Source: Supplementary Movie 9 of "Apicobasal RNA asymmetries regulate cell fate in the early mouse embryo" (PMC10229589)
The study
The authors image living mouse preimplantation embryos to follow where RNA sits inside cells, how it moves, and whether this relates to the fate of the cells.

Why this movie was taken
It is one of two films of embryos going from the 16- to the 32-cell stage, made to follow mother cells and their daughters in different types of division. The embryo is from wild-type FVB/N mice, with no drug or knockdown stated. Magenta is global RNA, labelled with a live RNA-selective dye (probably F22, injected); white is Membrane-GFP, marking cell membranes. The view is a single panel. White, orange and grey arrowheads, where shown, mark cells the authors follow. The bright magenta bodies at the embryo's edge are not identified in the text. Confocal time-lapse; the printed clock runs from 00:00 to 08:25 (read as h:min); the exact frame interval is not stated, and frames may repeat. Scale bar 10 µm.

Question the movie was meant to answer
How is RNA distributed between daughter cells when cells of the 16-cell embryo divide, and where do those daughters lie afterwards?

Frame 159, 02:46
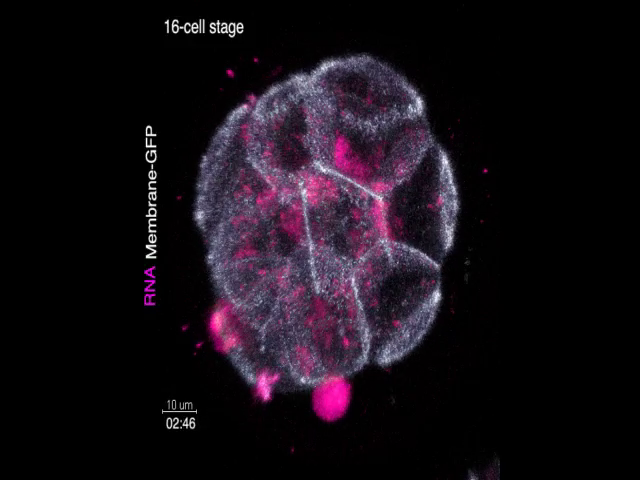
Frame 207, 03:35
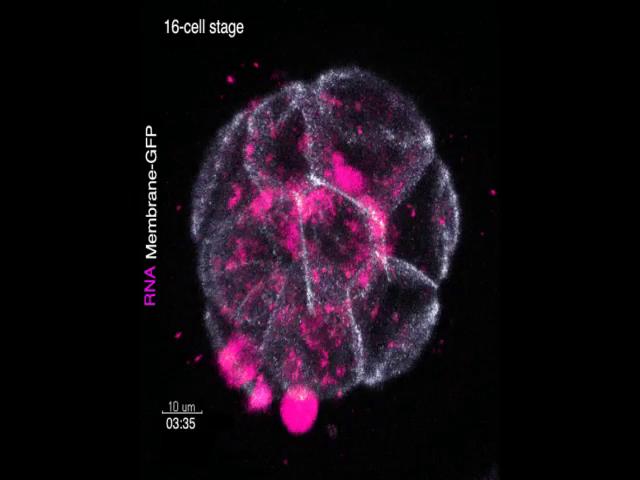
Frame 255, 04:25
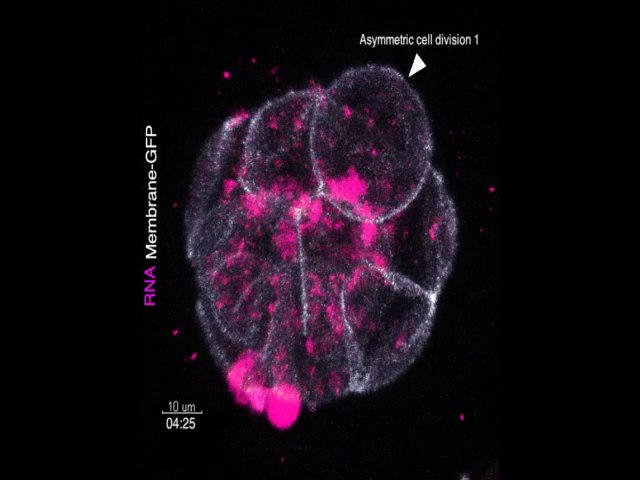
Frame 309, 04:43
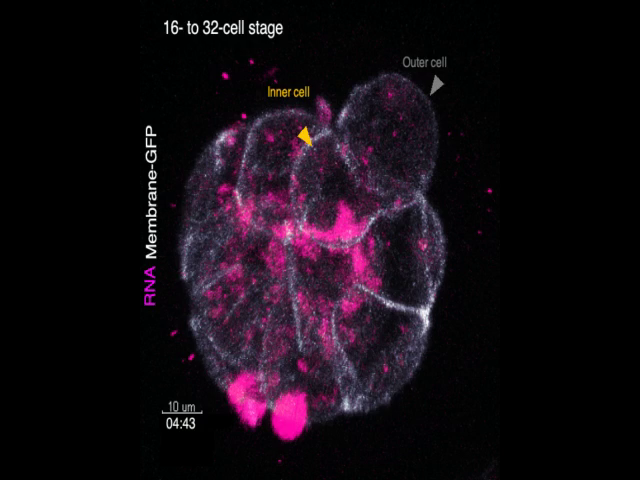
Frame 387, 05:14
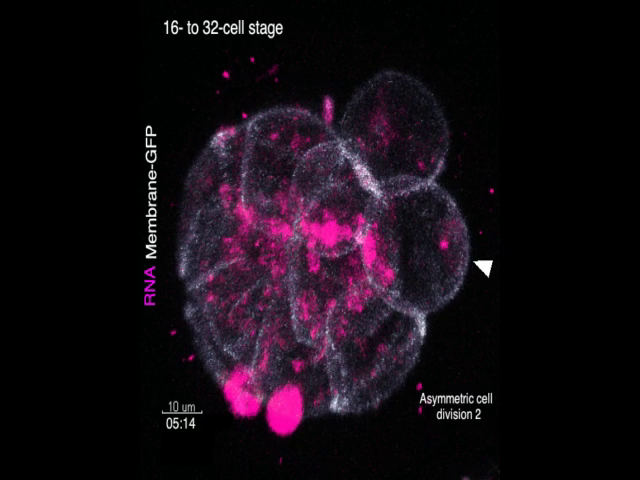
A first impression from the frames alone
Basal RNA mass survives mitotic remodelling and cleavage. Seen: the dense mass stays at the base while the cell rounds into an ovoid at 04:19-04:37, then lies in the inward daughter at 04:43. This is a direct example of the question, but the maintenance mechanism is unexplained. Established: mitotic entry reorganises interphase microtubules and nuclear architecture. Inference: nuclear crowding alone is unlikely to hold the mass; a mitosis-resistant anchor, organelle association or slow mixing is more plausible. Nuclear-envelope breakdown is not directly shown.

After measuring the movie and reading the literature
Basal RNA mass enters the inward daughter
In one measured outer cell of a dividing 16-cell mouse embryo, a dense clump of RNA at the inner end stays together while the cell rounds up and most of its signal then lies in the inward daughter, as the source paper itself reports for this kind of division.

What holds the RNA in place during division cannot be tested here: these films carry no chromatin, tubulin, lysosome or actin marker together with RNA in such a dividing cell, and no tracer. What follows separates the visible event from that question.

An outer cell of a 16-cell mouse embryo can divide so that one daughter stays outside and the other goes inside. In the upper mother a dense RNA mass sits at the inner (basal) end, survives rounding, and then lies mainly in the inward daughter. I measured this in one division of one embryo.

The film has one new image about every 6 minutes. From 04:00 to 04:37 the outlined mother elongates from aspect ratio 1.18 to 1.36, while 75-81% of its RNA signal stays in the basal half and the dense mass remains at 0.11-0.15 of the axis. Shrinking the outlines leaves a clear basal excess. At 04:43 the inner daughter has 941 bright pixels and the outer 2; summed signal is 78% inner, then 81% at 04:50. Some measurements cut the other way. The mass shrinks by 17% before cleavage, its bright area then grows, it changes shape across cleavage, and the outer daughter keeps about a fifth of the signal. The view is a partly saturated rendering, and the paper's own inner-to-outer ratio is only 1.4. "Most", not "all", is justified.

The second marked asymmetric division looks alike by eye, making two of two in this film. In the one marked symmetric division of Movie 8 the basal RNA is shared.

The paper reports this: its text says basal clusters are predominantly inherited by the internalising daughter, and Figs 7e-f and 10c show, plot (n = 10) and draw it.

The reader's mechanism is a list of possibilities. Organelle association before mitosis has support from the paper: ANXA11 links RNA to lysosomes, and basal foci move less than 3.5 µm. But three hours of nocodazole late in the 16-cell stage releases the RNA, so interphase retention needs microtubules. The ovoid stage seen here lasts about 24 minutes. I infer that large, sluggish clusters have little time to mix and the division plane decides who receives them (about 60%). A cortical anchor (15%) or surviving microtubules (12%) remain possible; Movie 8 does not separate them.

Related work shows unequal lysosome inheritance in human neural stem cells (PMC8836802) and actin-dependent endolysosomal assemblies in mouse oocytes (PMC11913445).

The observation is sound and already the paper's own result. Only retention through mitosis is left open, as an experiment to do and not a finding.

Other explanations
1. Mitosis-resistant anchor to the basal cortex or membrane (about 15%). For: the mass lies by the basal membrane and spreads along it at cleavage. Against: part of it stands off the membrane at some time points. No cortex perturbation exists here.
2. Surviving or spindle microtubules hold it (about 12%). For: late nocodazole disperses basal RNA. Against: nothing direct; no tubulin marker in this movie.
3. Overlap from a neighbour in the rendering (about 3%). For: neighbouring masses meet at the same junction, and bright area rises after cleavage. Against: signal persists in eroded outlines and the outer sister has 2 then 0 bright pixels; Fig. 7e shows the same in an inset of another example.
4. Nuclear crowding alone (about 2%). Unlikely if the nucleus breaks down (established knowledge); breakdown is not imaged, so untested.
5. Frame holds make persistence look longer, but eight distinct time points (04:00-04:43) support it.
Remaining 8%: other or mixed causes.

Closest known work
Nearest: PMC10229589 (source, opened): same event and movie, plotted with n = 10. Nothing in the observation is left as new; only the retention mechanism in mitosis is unaddressed in the passages read.
PMC8836802 (opened at passages): unequal lysosome inheritance at mitosis in human neural stem cells; same kind of event for the proposed carrier, different cells, no RNA mass.
PMC6890474 (opened at passages): ANXA11 tethers RNA granules to lysosomes in neurons; no division studied in the passages returned.
PMC11913445 (opened at passages): large endolysosomal assemblies in mouse oocytes depend on actin, not microtubules; mostly disassembled by the 2-cell stage, so a lead only.
PMC2954319 (opened at passages): maternal Cdx2 mRNA; FISH shows no drastic partitioning in the zygote.
PMC4111899 (search abstract only): basal nuclei precede asymmetric divisions in mouse embryos; no RNA.

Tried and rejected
Edge bleed: outlines eroded, not the cause. Frame holds: found; only distinct time points used. Brightness: jump at frame 207 is outside the window. Mass versus apical patch stability: contrast weak, unequal signal and fixed window. "Passes almost whole" was withdrawn: about 20% of rendered signal is in the outer daughter, bright area is not conserved, and the paper's ratio is 1.4x. Division 2 was not measured: the inner daughter's outline is unclear and the call budget was spent. Later left-hand divisions: RNA looks diffuse, but no comparable isolated mass was seen in the mothers, so no conclusion. Movie 8's 30-min sampling gives no mixing rate. Searches found no closer report than the source.

